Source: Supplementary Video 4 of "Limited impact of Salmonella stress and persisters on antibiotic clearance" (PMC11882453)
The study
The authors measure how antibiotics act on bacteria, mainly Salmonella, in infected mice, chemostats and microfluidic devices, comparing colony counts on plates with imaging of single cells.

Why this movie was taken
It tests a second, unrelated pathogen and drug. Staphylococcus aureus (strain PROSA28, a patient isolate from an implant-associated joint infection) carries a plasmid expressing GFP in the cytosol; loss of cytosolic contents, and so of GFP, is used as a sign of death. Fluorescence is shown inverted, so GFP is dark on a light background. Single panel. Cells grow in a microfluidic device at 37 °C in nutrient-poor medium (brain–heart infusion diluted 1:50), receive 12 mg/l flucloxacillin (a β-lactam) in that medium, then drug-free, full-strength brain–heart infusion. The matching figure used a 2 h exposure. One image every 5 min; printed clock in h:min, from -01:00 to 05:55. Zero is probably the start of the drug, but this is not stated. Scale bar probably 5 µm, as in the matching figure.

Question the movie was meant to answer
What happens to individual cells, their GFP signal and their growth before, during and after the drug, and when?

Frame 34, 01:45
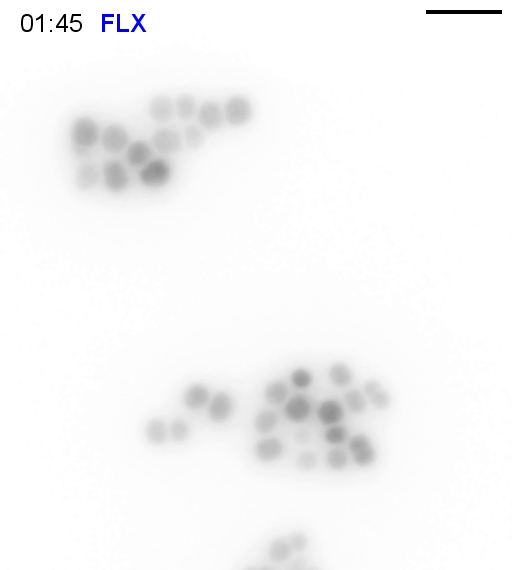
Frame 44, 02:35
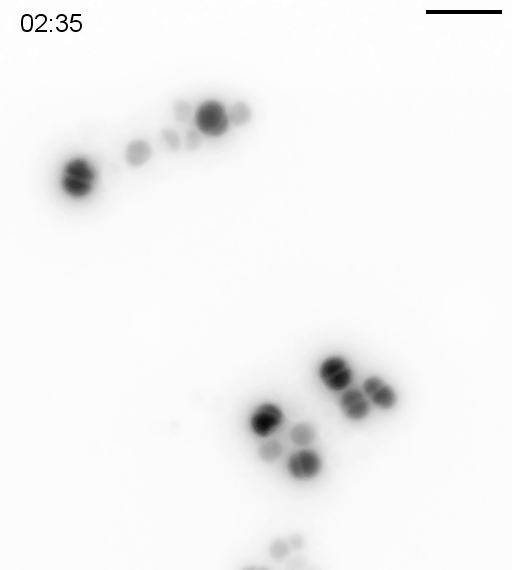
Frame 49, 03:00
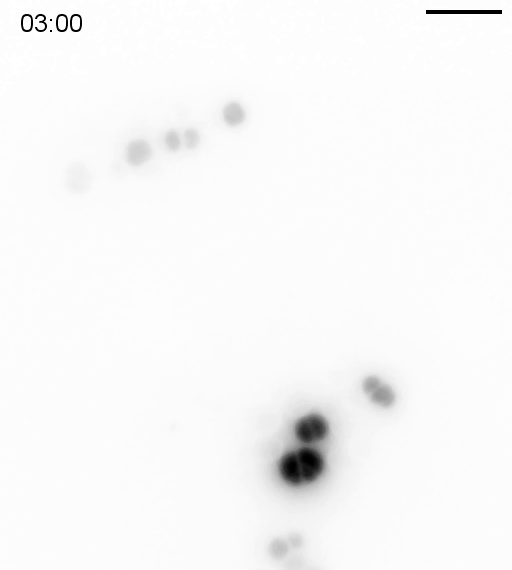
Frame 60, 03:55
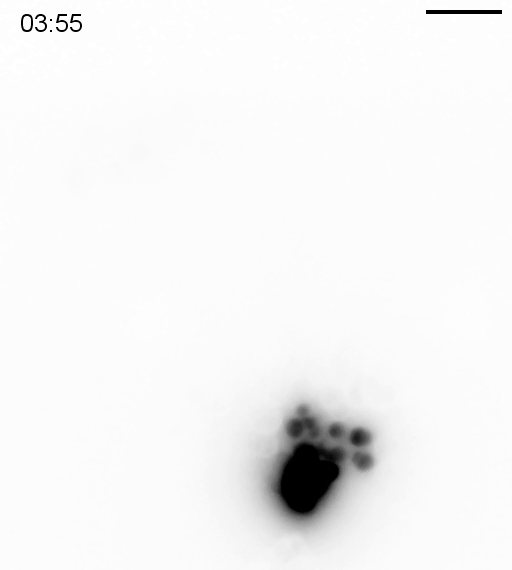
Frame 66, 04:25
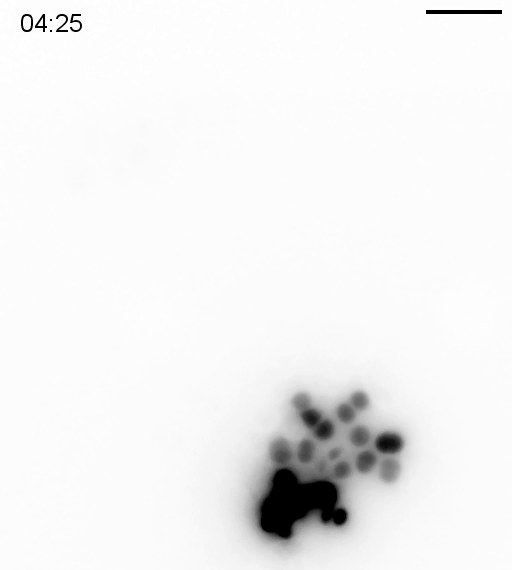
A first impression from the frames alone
Much of the death comes after drug removal, often preceded by swelling and a GFP surge. Seen: many cells still hold GFP when the FLX label ends (02:00). In rich broth several swell, gain GFP and become clefted by 02:20 to 02:35, then empty, some within one 5 min interval; losses run to about 03:35. Known: flucloxacillin acylates penicillin-binding proteins in a long-lived way. Inference: the richer medium may restart growth and autolysis faster than wall cross-linking recovers, so refeeding itself may kill damaged cells. If so, plating on rich agar could lower colony counts by killing cells that were alive when sampled, which bears directly on the study's comparison of plates with single cells. Slow washout remains an alternative.

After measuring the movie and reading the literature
Most staphylococci die after drug is gone
In this one movie, 29 of 31 staphylococci still holding GFP at the end of a two-hour flucloxacillin exposure lost it after the switch to drug-free rich broth, as the paper itself reports; the swelling and brightening began while the drug was still present, and the one survivor we could measure brightened too.

Flucloxacillin kills staphylococci by disabling wall cross-linking, so death can lag behind the chemical hit. What cannot be settled comes first: there is no drug-free dilute-broth arm, no washout tracer and no measure of bound drug, so the cause of late death is inferred. All cell counts come from one field.

The lag itself is plain. The drug label runs from -00:05 to 02:00. Of 31 cell bodies present in the last labelled frame, 29 lost their GFP between 02:05 and about 03:20, and two founded the final colony, one of them traced by eye. Some cells, 4-9 of about 40, had already gone during exposure. Faint ghosts remain where late cells were, and steady cells at the lower edge argue against a display change.

The first reader placed swelling and the GFP surge in rich broth. Measurement moves their start earlier. From 00:00 to 02:00, in drug and poor medium, 22 of 29 cells grew at least 1.2-fold in area, though a cruder area measure missed this. From 01:15 to 02:00, 24 of 29 brightened at least 1.2-fold. After the switch only 7 of 30 more than doubled their GFP; six emptied and one survived. Thirteen of 30 died with at most a 10% further gain. The surge therefore does not mark coming death.

Is refeeding the killer? Drug removal and enrichment coincide, so the movie cannot say. Fig. 4b, read by eye, is mixed. From 2 to 3 h, cells refed after 2 h died at about 1.1 per hour against 0.8 in continued drug. But cells refed after 1 h died no faster than continued drug, and the 4 h switch changed nothing: one comparison for, two against, with replicates differing about twofold at 2 h. I judge persistent target-bound drug the main cause (about 75%), with a material refeeding share possible (about 25%).

The finding is not new. The paper's section on broad post-exposure killing states it, Fig. 4 shows this same field and plots the loss, and the authors draw the same conclusion about colony counts. They argue that rich medium harms enrofloxacin-treated Salmonella and review beta-lactam cases in Supplementary Note 3. Related work shows damage appearing during recovery from ampicillin (PMC10090945) and autolysins mediating beta-lactam lysis of S. aureus (PMC12818397).

What is left is small: the early onset of swelling and brightening, and one missing control, recovery in drug-free 1:50 broth.

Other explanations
1) Refeeding accelerates death. For: 6 of the 7 cells that more than doubled GFP after the switch then emptied. In 1 of 3 Fig. 4b comparisons the refed group dies faster: from 2 to 3 h, 0.63 to 0.20 (about 1.1 per h) after 2 h exposure, against 0.61 to 0.28 (about 0.8 per h) still in drug and poor medium. Against: 2 of 3 comparisons show no acceleration (after 1 h exposure, 0.66 at 2 h and 0.34 at 3 h, no faster than continued drug; after the 4 h switch the rate stays about 0.8 per h, 0.13 to 0.06 by 5 h). 13/30 cells died with 10% or less post-switch GFP gain. Values are eye read-offs of pooled curves; replicate survival at 2 h ranges about 0.4-0.85. Because removal and refeeding coincide, an equal rate does not exclude refeeding offsetting the loss of drug. About 25% that it adds a material share; about 10% that it is the main cause.
2) Slow washout. Survivors re-form septa within about 1 h, against long-lasting free drug at inhibitory level; no dye was used. About 10% as main cause.
3) Artefact (detachment, bleaching, rescaling). Ghosts and steady edge cells argue against it; a few losses by detachment are not excluded. About 3-5%.
4) GFP surge as a death signal: not supported. Surviving cell 18 surged about 4-fold (n = 1 measured survivor). Continued synthesis from the PpdhABCD promoter with blocked division is an inference.

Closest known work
Nearest: PMC11882453 (source, opened): same cells, same delayed death, same proposed mechanism, same CFU conclusion. What is left: only per-cell timing (swelling and GFP rise starting during exposure; surge not specific to dying cells), from one field, and the untested refeeding share.
PMC10090945 (passages opened): E. coli and Salmonella after ampicillin; damage appears during resuscitation, with healthy, damaged and failed fates. Differs in species, and concerns rare persisters.
PMC12818397 (passages opened): autolysins, mainly Atl, mediate beta-lactam lysis of S. aureus; does not, in the passages read, time death after removal.
PMC13336005 (passages opened): E. coli resuscitating in fresh medium with beta-lactam; survivors slow growth.
PMC10333910, PMC8372035 (search openings only; not opened): lysis versus filamentation, and mechanics of beta-lactam lysis.

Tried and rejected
Gain-8 view for ghosts blanked the image; replaced by stretched contrast. First tracker drifted to bright neighbours; replaced by nearest-peak tracking, which stopped with an error on the 31st cell, followed by eye. Area at 60% of maximum was insensitive and showed no clear swelling; Laplacian-watershed area showed it, so the swelling size depends on the method. Figure file not reachable from Python, so Fig. 4b values are eye read-offs. Surge as a predictor of death rejected. None of nine searches showed, in the openings returned, a single-cell movie study of S. aureus after beta-lactam removal; older and closed literature was not reachable.

